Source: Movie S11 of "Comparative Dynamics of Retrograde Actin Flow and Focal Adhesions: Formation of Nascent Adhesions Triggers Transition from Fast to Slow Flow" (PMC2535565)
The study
The authors film cultured cells spreading on a surface, using enhanced phase contrast and fluorescence microscopy, to compare the behaviour of the actin cytoskeleton with that of focal adhesions (sites linking the cell to the substrate).

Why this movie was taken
To view adhesion sites and a stress-fibre component in the same cell. A spreading REF-52 rat fibroblast expresses YFP-paxillin (red, marks focal adhesions) and was microinjected with rhodamine-myosin II (cyan, used as a marker of stress fibres; earlier work showed it as distinct clusters of bipolar minifilaments). No drug treatment is mentioned. Single merged panel, epifluorescence, 100x objective. Each channel every 30 s, 12 min in total. Field of view 34 × 24 µm (about 0.11 µm per pixel); no printed clock or scale bar.

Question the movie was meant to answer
How, if at all, do the myosin II signal and the paxillin-marked adhesions move or change over time, relative to each other and to the cell?

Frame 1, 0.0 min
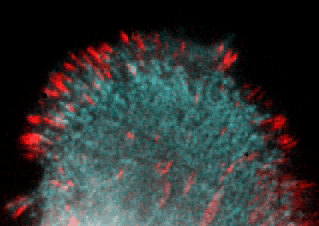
This REF-52 fibroblast is spreading on its substrate, a process that couples actin assembly at the margin to contraction behind it. In fibroblasts generally, actin polymerises at the edge, and the network is driven rearward by membrane resistance and by pulling from myosin II, whose bipolar minifilaments slide antiparallel actin filaments. Focal adhesions link that actin to integrins bound to the substrate; paxillin is one of their scaffold proteins, and adhesions usually enlarge and elongate under tension.

Here the cell already has mature-looking adhesions: paxillin forms plaques roughly 1–3 µm long around the curved margin, mostly pointing inward, as expected if radial actin bundles pull on them. Myosin II is sparse in the outermost few micrometres and becomes a dense, mottled network of clusters farther in, some meeting or overlapping the inner ends of adhesions. That arrangement suggests contractile bundles anchored at the rim, although actin itself is unlabelled. Other paxillin plaques lie well inside the margin, probably left behind as the edge advanced. Both signals rise toward the cell body, where greater thickness adds out-of-focus light.

One frame cannot reveal motion. The test is whether myosin clusters travel inward while adhesions hold still, or whether the two move together.

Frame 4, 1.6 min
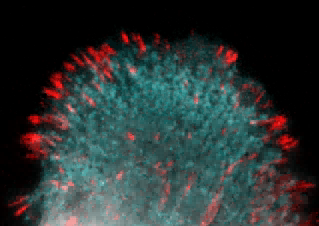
The myosin network is flowing toward the cell body while the adhesions hold still. The myosin mottling moves inward as a coherent pattern, at about 0.6 µm/min beneath the upper and left margins and about 0.3–0.4 µm/min on the right flank. Each sector heads away from its own stretch of margin, as centripetal flow requires. The large paxillin plaques around the rim and the isolated ones farther in stay almost where they started, so they are probably gripping the substrate while actomyosin slides past. Myosin contraction and actin assembly at the edge probably both drive this flow, though actin is unlabelled.

The upper margin has also advanced by about 1 µm beside the prominent upper adhesion, filling a concave stretch, and a thin, myosin-poor lamella has extended on the flank below it. Actin polymerisation probably drives both. Myosin clusters now occupy a formerly sparse area behind the upper edge. Inward flow cannot carry them outward, so they were probably assembled there. Adhesions nearby are remodelling: the prominent plaque has lost its inner tail and become compact, and a small neighbouring plaque has faded.

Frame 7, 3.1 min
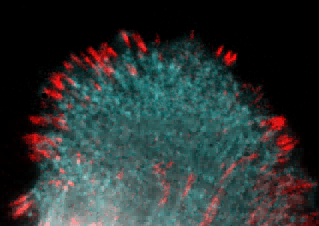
The adhesions are turning over in place while the myosin network keeps flowing inward past them, at about 0.5–0.7 µm/min beneath the upper and left margins and more slowly on the right flank. Most large rim plaques still hold position. On the left flank, one paxillin plaque has lengthened inward by several tenths of a micrometre, and the pair at the lower left corner has thickened, as expected of adhesions maturing under tension, though force is not measured here.

Several small plaques behind the left rim and beneath the central myosin network fade where they sit instead of being swept along with the myosin, most within about a minute. They are probably disassembling, so only some isolated plaques, such as the long ones near the cell body, still appear to be gripping. A new small plaque also forms beneath the lower left region and persists, so not every inner adhesion is left over from an old edge.

Myosin clusters now fill more of the upper lamella, close behind its margin, although the flow is carrying the pattern away from that edge. New minifilaments must therefore be forming or enlarging near the margin, probably by local assembly. The thin lamella that had extended on the flank below the upper-right adhesion draws back by at least 1 µm.

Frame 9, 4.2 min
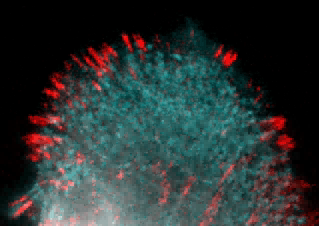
The cell is pushing out new lamella faster than it fills it with myosin or builds adhesions beneath it. At the upper margin, a pointed protrusion advances about 2 µm in a minute or so, probably driven by actin polymerisation. A small paxillin plaque that sat at the old edge stays put and dims as the margin passes over it, so this adhesion is left behind rather than carried forward.

The protrusion holds only faint, diffuse myosin signal. Behind it, the clustered zone begins about 1 µm deeper, as expected from the inward flow, because the whole mottled pattern moves toward the cell body in step. Protrusion and flow therefore run in opposite directions: the membrane goes out while the contractile network goes in. The network seems to move almost twice as far in the last step, but simultaneously across the upper and left sectors, so a longer gap between exposures is likelier than a surge of contraction.

Adhesions remodel individually: the upper-left rim pair shrinks and a plaque behind the upper rim thins, while those lower on the left flank stay anchored. The lower right margin draws back slightly, so spreading is not uniform.

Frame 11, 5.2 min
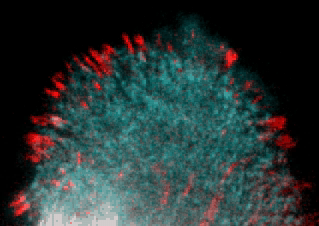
The protrusion at the upper margin is broadening into a lamella rather than simply lengthening: its tip withdraws slightly, then recovers to about its earlier reach while its shoulders fill outward. Actin assembly has probably spread sideways along the edge. The right flank also advances by roughly 1 µm past its small paxillin plaques, which stay near their old positions. The small plaque beneath the upper protrusion also holds its place and remains visible, so it has not simply dissolved as the edge passed over it.

Adhesions change mainly by local gain or loss of paxillin. A plaque at the protrusion's base becomes more distinct, while the smaller member of the upper-right pair fades. The large left-flank plaque and the lower-left pair shorten at their inner ends, with outer ends nearly fixed, suggesting partial disassembly.

Myosin's mottled network continues to slide inward around these anchors, at roughly 0.8–0.9 µm/min behind the upper margin and half that or less on the right. The flow persists while the edge above it spreads, so local advance does not depend on halting it. Myosin signal in the protrusion remains weak and largely diffuse, so extension still precedes dense cluster assembly.

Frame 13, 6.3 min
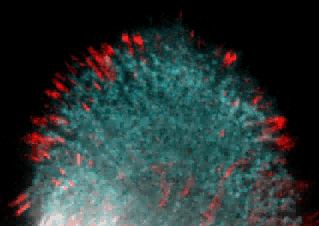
The upper protrusion withdraws: after a brief, narrow pointed stage its tip draws back by about 1.5 µm and its right shoulder by up to 3 µm, while the paxillin beneath it does not follow. The small plaque overrun earlier stays put and now lies at the receding edge, and a faint paxillin streak appears just beyond the visible cytoplasm, perhaps in a thin remnant of the old tip. Actin assembly there has probably slowed relative to retraction, with too few adhesions to stabilise the new lamella. Two small plaques at its base sharpen briefly, then fade.

Older adhesions keep remodelling in place. The upper-left plaque loses paxillin along its shaft, leaving a compact outer head, while the left-flank plaque and lower-left pair extend inward again, so their earlier shortening was reversible.

Myosin keeps flowing toward the cell body in every sector, at about 0.55–0.75 µm/min beneath the upper and left margins and 0.4 µm/min on the right. That speed is similar to the earlier, protruding stages, so the withdrawal does not need a faster flow beneath it. Myosin clusters also become more conspicuous behind the right flank, filling lamella that was sparse before. Because flow there is inward, local minifilament assembly is the likely source.

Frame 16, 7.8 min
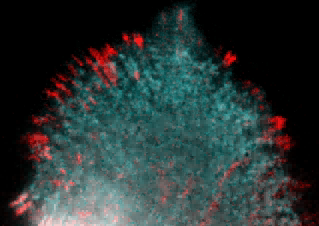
The upper protrusion recovers: after pausing, its margin re-extends by about 2 µm, mostly in the last minute. The paxillin streak just beyond the retracted cytoplasm holds still, and the new lamella grows over it. It was probably a surviving foothold, and it now looks longer. The small plaque overrun earlier also stays put, then fades almost completely. Meanwhile, the edge below the upper-right adhesion retracts by about 1 µm and curves inward between anchored plaques, as contraction would produce, while flank paxillin weakens.

Myosin now reaches the protrusion's base, probably through new minifilament assembly, since inward flow could not populate this region. Behind it the pattern keeps moving toward the cell body, at about 0.65 µm/min under the upper margin and 0.45 µm/min on both flanks. The network is thus probably replenished near the rim and removed inward: in U2-OS cells, myosin puncta likewise appear near the lamellipodium–lamella boundary and flow rearward (PMC3978067). An inner paxillin plaque beside this zone brightens without moving, while the left-flank plaque loses its inner tail. Adhesions therefore remain fixed even as the network slides around them.

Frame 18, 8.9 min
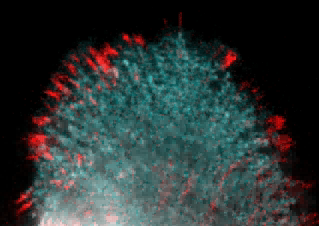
The upper protrusion collapses again, so its recovery at 7.8 min was only transient. Its margin withdraws about 3 µm in roughly a minute, yet the paxillin streak beneath it barely shifts and is left outside the main cytoplasm, probably in a retraction fibre. Myosin lines up behind it as a thin inward streak, suggesting a contractile bundle pulling on this foothold. Actin assembly probably continues nearby, because thin lamella fills outward beside the upper-right adhesion and between the upper-left plaques.

Myosin flow can be seen cluster by cluster here: inward of the large upper-left plaque, a bright cluster moves about 0.8 µm inward in steady steps, while a small paxillin plaque beside it stays put. The surrounding mottling travels the same way at about 0.6–0.7 µm/min, so this cluster is carried by a general flow rather than being an exception. Turnover alone would not shift the whole pattern together.

Adhesions still remodel in place. The large upper-left plaque loses its inner tail, smaller plaques to its left gain paxillin, and the lower-left pair shortens at its outer ends, where the margin recedes slightly.

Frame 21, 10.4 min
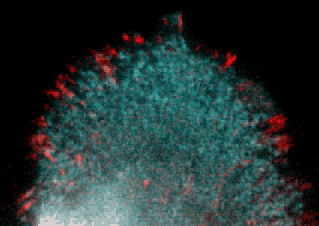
The cell is now spreading and retracting in neighbouring sectors, while existing adhesions set where the edge can hold. The upper protrusion re-extends within about a minute, then narrows to a thin sheet between two stationary paxillin streaks, with one side pinned along the longer streak. That supports reading the streak as a surviving foothold. On the right flank, the edge that had curved inward refills by roughly 1.5–2 µm, mostly late in this interval, passing over weak paxillin plaques that stay behind; renewed actin assembly is the likely cause.

Elsewhere, the thin lamella beside the upper-left plaques and next to the upper-right adhesion withdraws. The large upper-left plaque first extends inward where it overlaps myosin, then loses paxillin, while the upper-right plaque stays strong. Small plaques at the protrusion's base and near the upper-right adhesion appear without sliding, suggesting new adhesion assembly.

Myosin continues to flow toward the cell body in every sector, whether the edge above it advances or retreats. Its pattern takes two unusually long steps here, but they occur together around the cell and flank one of ordinary size, equal to about 0.6 µm/min beneath the upper margin. A longer gap between exposures explains this better than two synchronous accelerations.

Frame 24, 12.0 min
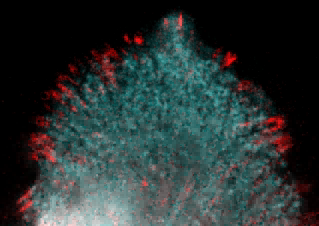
The two paxillin footholds now support a fuller lamella: the upper protrusion widens from a thin sheet within about a minute, then its right shoulder draws back slightly. Both streaks hold position throughout, while myosin signal rises between them and reaches nearly to the tip by the end. New minifilaments probably assemble there, because inward flow could not deliver them outward, though diffuse paxillin rises too, so thicker cytoplasm may contribute.

Adhesion fate remains local. The small plaques at the protrusion's base fade, while one beside the upper-right adhesion persists. An inner left plaque disappears within about half a minute, whereas diffuse paxillin on the refilled right flank condenses into a distinct plaque, probably a maturing adhesion.

Myosin is still moving inward at about 0.5 µm/min beneath the upper and left margins and 0.3 µm/min on the right, past plaques that stay put. Over 12 minutes, adhesions mostly grow, shrink or vanish in place while a continuous centripetal flow carries myosin past them. Flow and turnover act together: clusters are transported inward while fresh signal appears near the rim.

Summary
This fibroblast spreads by repeatedly extending and retracting its lamella over substrate-bound adhesions, while a myosin II network flows continuously from behind the edge toward the cell body. Actin polymerisation probably drives the extensions, and myosin pulling on adhesion-anchored actin probably contributes to the flow and to retraction; neither actin nor force was imaged.

At 0.0 min, paxillin plaques lined the margin, with dense myosin clusters deeper. By 1.6 min, the myosin pattern was already moving inward past them, and it did so in every later interval. By 3.1 min, several small inner plaques had faded in place. From 4.2 min, an upper protrusion extended with little clustered myosin, withdrew by 6.3 min, recovered by 7.8 min and collapsed by 8.9 min, leaving a paxillin streak outside the main cytoplasm. It re-extended by 9.4 min, narrowed by 10.4 min and by 12.0 min was a fuller lamella with two paxillin streaks and more myosin. Across the movie, rim plaques gained or lost paxillin individually. "In place" needs one qualification: left-flank and lower-left plaques shifted inward by about 1 µm.

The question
The movie answers this clearly: the two signals part company. Myosin II moves inward as a coherent pattern, at about 0.5–0.7 µm/min beneath the upper and left margins and 0.3–0.5 µm/min on the right flank, each sector heading toward the cell body. Paxillin plaques barely move. The upper-right and right-flank plaques stay within about half a micrometre from 0.0 to 12.0 min, and even the left plaques creep at under 0.1 µm/min, several times slower than the myosin beside them. Adhesions change mainly by gaining or losing paxillin, even as the margin passes over or retreats from them (4.2, 8.9 min).

Transport does not exclude turnover. The pattern remains recognisable as it moves over successive images, with displacement growing with time, and one bright cluster passes a stationary plaque by about 0.8 µm (7.8–8.9 min). Yet myosin also appears in new lamella (3.1, 12.0 min), where inward flow cannot deliver it, so clusters probably assemble near the rim. In U2-OS cells, myosin puncta similarly appear near the lamella's front boundary and flow rearward (PMC3978067). In the study's companion recording of a REF-52 cell, actin bundles move inward at about 0.5 µm/min while a paxillin plaque is nearly still, so myosin here probably travels with actin. A few steps look almost twice as long across several sectors at once (by 4.2 min, and 8.9–10.4 min); missing frames are likelier than speed bursts.

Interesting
1. The protrusion returned to a paxillin streak that became visible during its first withdrawal and outlasted the second (6.3, 8.9, 12.0 min). A surviving adhesion may guide or stabilise re-extension. The persistence is clear, but causation is a guess. Laser-ablating the streak during a retraction, with ablation elsewhere as a control, would test it.

2. Left-flank and lower-left plaques shifted inward by about 1 µm over 12 min, while right-side plaques moved half that or less. Myosin also flows faster on the left. The slow shift could be sliding under tension or loss at outer ends with gain at inner ends. I am fairly sure of the displacement, but not its mechanism or any link to flow speed. Photobleached marks on paxillin, combined with traction-force imaging, would distinguish these.

3. Myosin stayed weak in the early protrusion but rose between the two paxillin streaks by 12.0 min, against the direction of flow. Anchorage may promote minifilament assembly, though lamella age or thickness could explain it. My confidence is low. TIRF imaging with a volume marker, on patterned adhesive spots, would test whether anchorage comes first and matters.

